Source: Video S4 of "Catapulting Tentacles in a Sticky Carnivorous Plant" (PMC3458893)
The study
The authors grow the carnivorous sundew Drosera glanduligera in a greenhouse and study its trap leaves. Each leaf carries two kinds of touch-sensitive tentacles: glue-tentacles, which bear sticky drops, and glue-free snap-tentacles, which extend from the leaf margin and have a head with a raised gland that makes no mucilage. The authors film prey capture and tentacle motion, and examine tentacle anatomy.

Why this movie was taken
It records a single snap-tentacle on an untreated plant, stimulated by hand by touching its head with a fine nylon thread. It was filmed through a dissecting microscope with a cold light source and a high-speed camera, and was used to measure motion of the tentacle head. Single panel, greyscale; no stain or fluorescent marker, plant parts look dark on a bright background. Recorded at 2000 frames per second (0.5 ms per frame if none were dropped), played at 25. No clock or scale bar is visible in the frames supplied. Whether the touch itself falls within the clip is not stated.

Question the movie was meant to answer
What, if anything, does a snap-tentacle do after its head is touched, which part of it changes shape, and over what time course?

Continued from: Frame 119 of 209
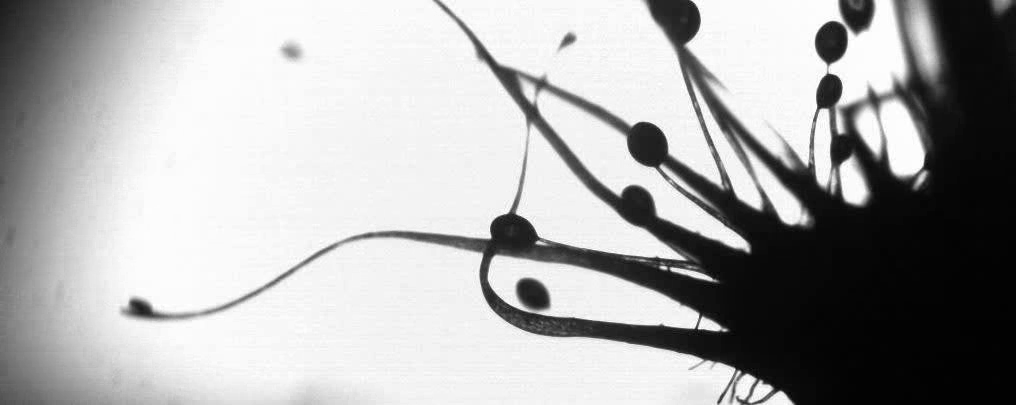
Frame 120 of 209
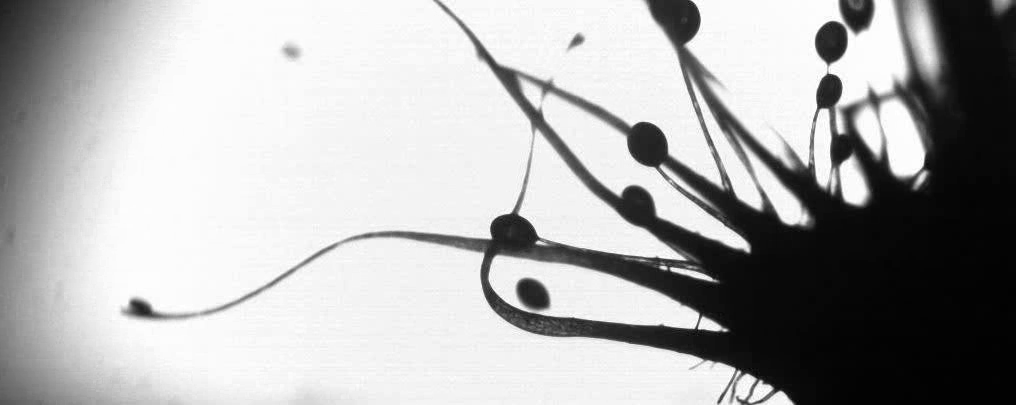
The motor tissue is still driving the closing stroke, carrying the head about another 2° inward over the glue-tentacles in this single 0.5 ms step. That matches the roughly 4° per millisecond of the previous interval, so there is no clear braking yet, although one step is too short to reveal a gradual slowdown.

The head now travels almost purely inward, with hardly any further rise, which puts it near the top of its arc. Any further bending should bring it down toward the leaf. Displacement shrinks steadily from the head down the thin outer stalk and is almost nil at the tight C, so the outer part still turns as a passive lever while the narrowing zone does the bending. The C itself changes too little here to show any new strain, fold or wrinkle, so the balance between elastic recoil and water movement stays open. The neighbouring snap-tentacle remains set.

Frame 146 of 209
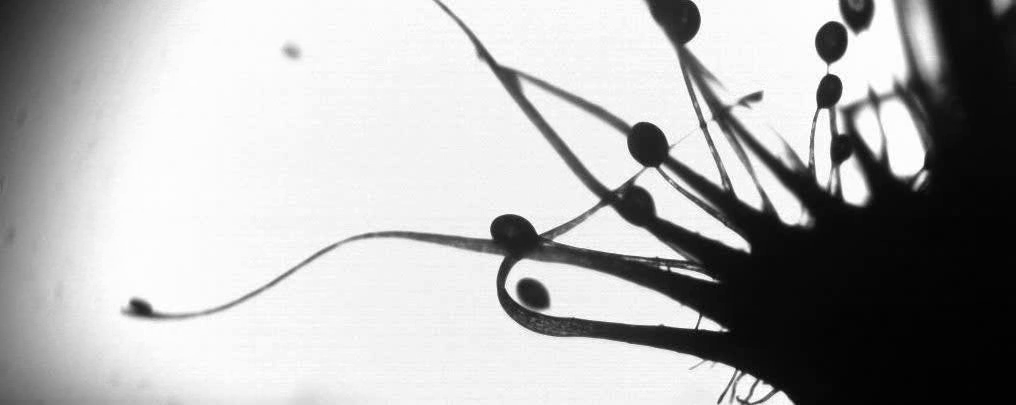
The motor tissue is still folding the tentacle, but the stroke is now losing pace. The outer part turns roughly another 40° in 13 ms, near 3° per millisecond against about 4 before. Head speed falls by around a third, mostly over the second half, with no stop or rebound. By 72.5 ms into the recording, the head has passed the top of its arc and is descending inward over the glue-tentacles, as prey delivery would require.

The C curls further and shifts slightly inward while the base stays fixed, so the same zone is still straining. Slowing probably means stored stress is running down, water movement is nearing balance, or the crowded inner face resists further folding. Swing out of plane could exaggerate it; the crossed glue-tentacles do not move, so collision is unlikely.

The tip turns less than the stalk behind it, so the outer part is not perfectly rigid as I described: it may flex, lag or twist. The neighbour remains set.

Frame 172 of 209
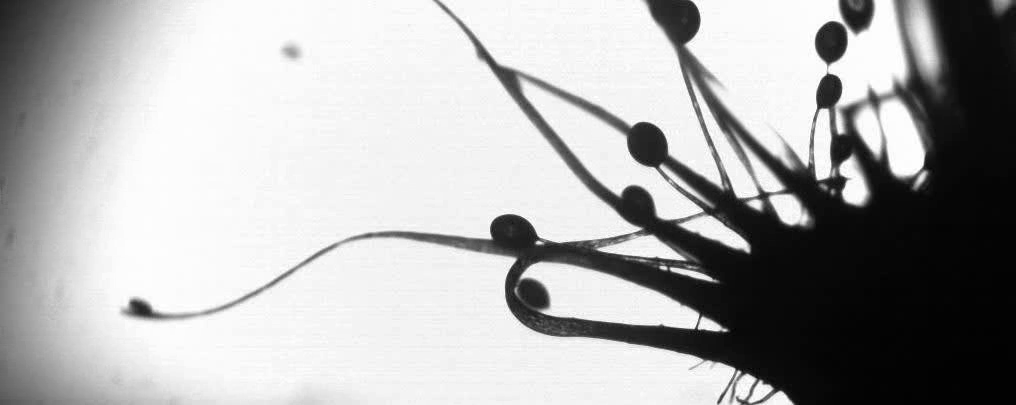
The motor tissue is still closing the trap, but its drive is fading. The outer part turns only about another 20 to 25° in 13 ms, just under 2° per millisecond against about 3 before, and head speed falls by roughly a third. The tentacle has now folded back almost along its own base, 85.5 ms into the recording.

The head descends past the drops to overlap the lower glue-tentacle stalks near the blade. With prey aboard, this path would carry it deep among the sticky tentacles. Those stalks do not move, so the head is probably passing at another depth and slowing without a collision.

The C tightens slightly and draws inward while the base stays fixed, so bending remains confined to the same zone. A gradual decline suits either damped recoil of prestressed walls or water flow nearing balance, and a crowded inner face may add resistance. No fold is resolved. The neighbour remains set.

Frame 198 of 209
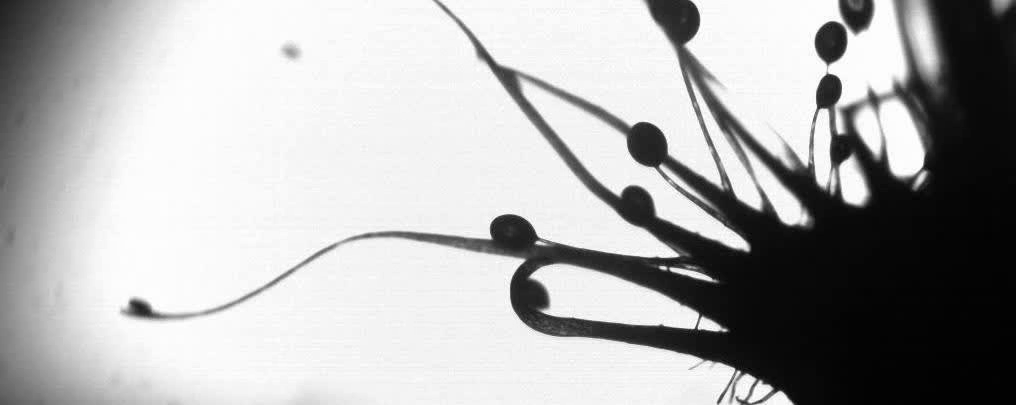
The motor tissue is still folding the tentacle in the last part of its stroke. The visible outer stalk turns only another 15° or so in 13 ms, just over 1° per millisecond compared with nearly 2 before, with no abrupt stop or rebound. By now, 98.5 ms into the recording, the tentacle has almost reversed its direction.

The head passes into the leaf's silhouette early in this interval, so it has reached the blade margin in projection. Head speed can no longer be followed, and contact with the leaf surface cannot be seen. With prey aboard, this path would deliver it toward the blade. The stalk keeps turning without obvious buckling, so any contact has not yet halted it.

The C draws slightly further inward while the broad base stays fixed, so the same narrowing zone is still straining. The gradual decay fits running-down elastic stress, water flow nearing balance, or growing resistance from compressed inner tissue. The neighbour remains unfired.

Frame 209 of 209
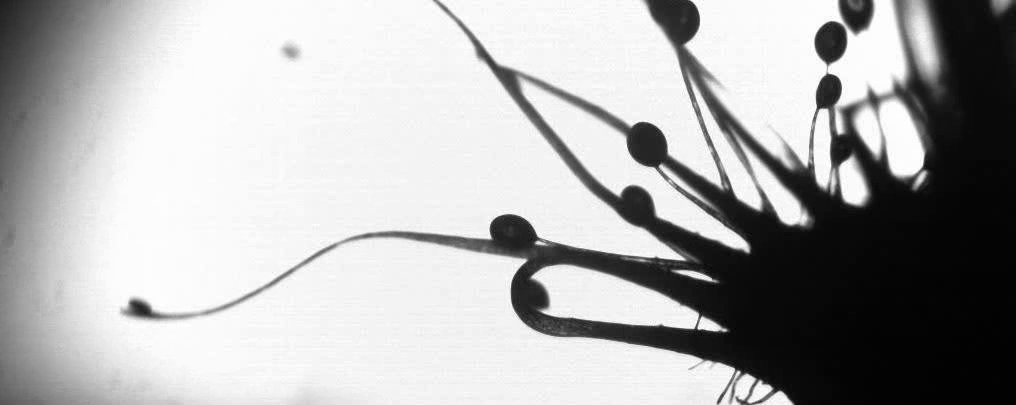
The snap-tentacle finishes its stroke and comes to rest folded. For about the first 2.5 ms the outer stalk still sinks toward the blade, sliding across the neighbour's base in projection, and the outer rim of the tight C still draws very slightly inward. Both then stop within about a millisecond, near 101 ms into the recording, and over the last 2.5 to 3 ms they hold with no measurable rebound. The bend was already under way in the first frame, so the whole stroke took at least about 101 ms.

The stalk was still sinking at a fair pace just before it halted, so this ending is more abrupt than the long slowing before it. The hidden head or outer stalk probably met the blade or its tentacles, where prey would be delivered, although the contact itself cannot be seen. A closed-up inner face of the hinge could also block further folding.

Only the narrowing zone of the stalk bent strongly. This hold is too short to show whether the bend is reversible, but in this species the movement is described as irreversible and destructive to the hinge tissue (PMC8150269, PMC9740574). Water shifts, elastic release or both could still have driven it. The neighbour never fired.

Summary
The snap-tentacle works as a touch-triggered lever: a thin outer part carries the sensory head, and a bending zone farther down the stalk moves it. The touch is not visible. The motor tissue was already bending the stalk in the first frames, moving the head by only about a quarter of the outer stalk's thickness in 5.5 ms. Its speed then doubled roughly every 4 ms for about 20 ms and kept rising more gently to about 4° per millisecond before 59 ms (frame 119), when the outer part had passed upright. Turning slowed to about 3, then 2, then 1° per millisecond. The head passed over the glue-tentacles and into the leaf's silhouette, and the outer stalk kept sinking until about 101 ms (frame 203), then held still to 104 ms. The visible stroke therefore lasted at least 101 ms and turned the outer stalk through roughly 180° in projection. The lower face must have lengthened relative to the upper. Rapid water movement, release of elastic stress or both could drive this, but silhouettes cannot show turgor or cell shape. With prey aboard, the motion would carry it inward.

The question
The movie answers this clearly for movement, bending site and most of the time course, but only partly for the link to touch. The tentacle bends toward its gland-bearing side, sweeping its head inward over the leaf. Strong bending is confined to the stalk where its broad, textured stretch begins to narrow. The base stays fixed, and the outer part is carried along with some out-of-plane swing, flexing or twisting. Frames 1 to 38 show a slow, growing creep, frames 38 to about 109 the acceleration and fastest swing, frames 109 to 203 the decline, and the last few frames rest. The sweep that the eye can follow, from frame 38 on, takes a little over 80 ms, close to the 75 ms quoted for this species from touch to complete bending (PMC9740574). Because the movement began before the clip, neither the touch nor the latency can be measured, and the trigger comes from the background. The mechanism remains unresolved.

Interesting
1. The stroke grows almost exponentially from an invisible creep, with no latch-like jump and no ringing. This could mean a drive that recruits more and more motor cells, followed by well-damped, water-limited bending and not snap-buckling. Water alone may be fast enough: its transport limit in this tentacle has been estimated at about 16 ms (PMC8150269). I am confident of the kinetics but not of the cause. Film from before the touch, track curvature in every frame, and vary turgor with osmotica.

2. The hinge folds into a tight C and stays folded, without rebound, for the few milliseconds left. Other work calls this movement irreversible and destructive to the hinge tissue (PMC8150269, PMC9740574), so cells on the inner face may shorten, wrinkle or fail, making each tentacle single-use. In the companion close-up (Video S5) a hinge also closes into a sharp fold, but it slows gradually and is still creeping near the end. The more sudden halt here may therefore be contact with the leaf. The fold is certain; cell damage and contact are not visible in this movie. Image hinge cells before and after firing, then follow the tentacles for days and touch them again.

3. The neighbouring snap-tentacle never fires, although the moving head crosses it in projection. Each tentacle may be an independent electrical unit, letting a leaf keep traps in reserve; in the Cape sundew, action potentials run to the tentacle base but not into the trap tissue (PMC10181276). I am moderately sure for this brief period, but delayed spread or an insensitive neighbour is possible. Record action potentials from both while touching one, film longer, then touch the neighbour.

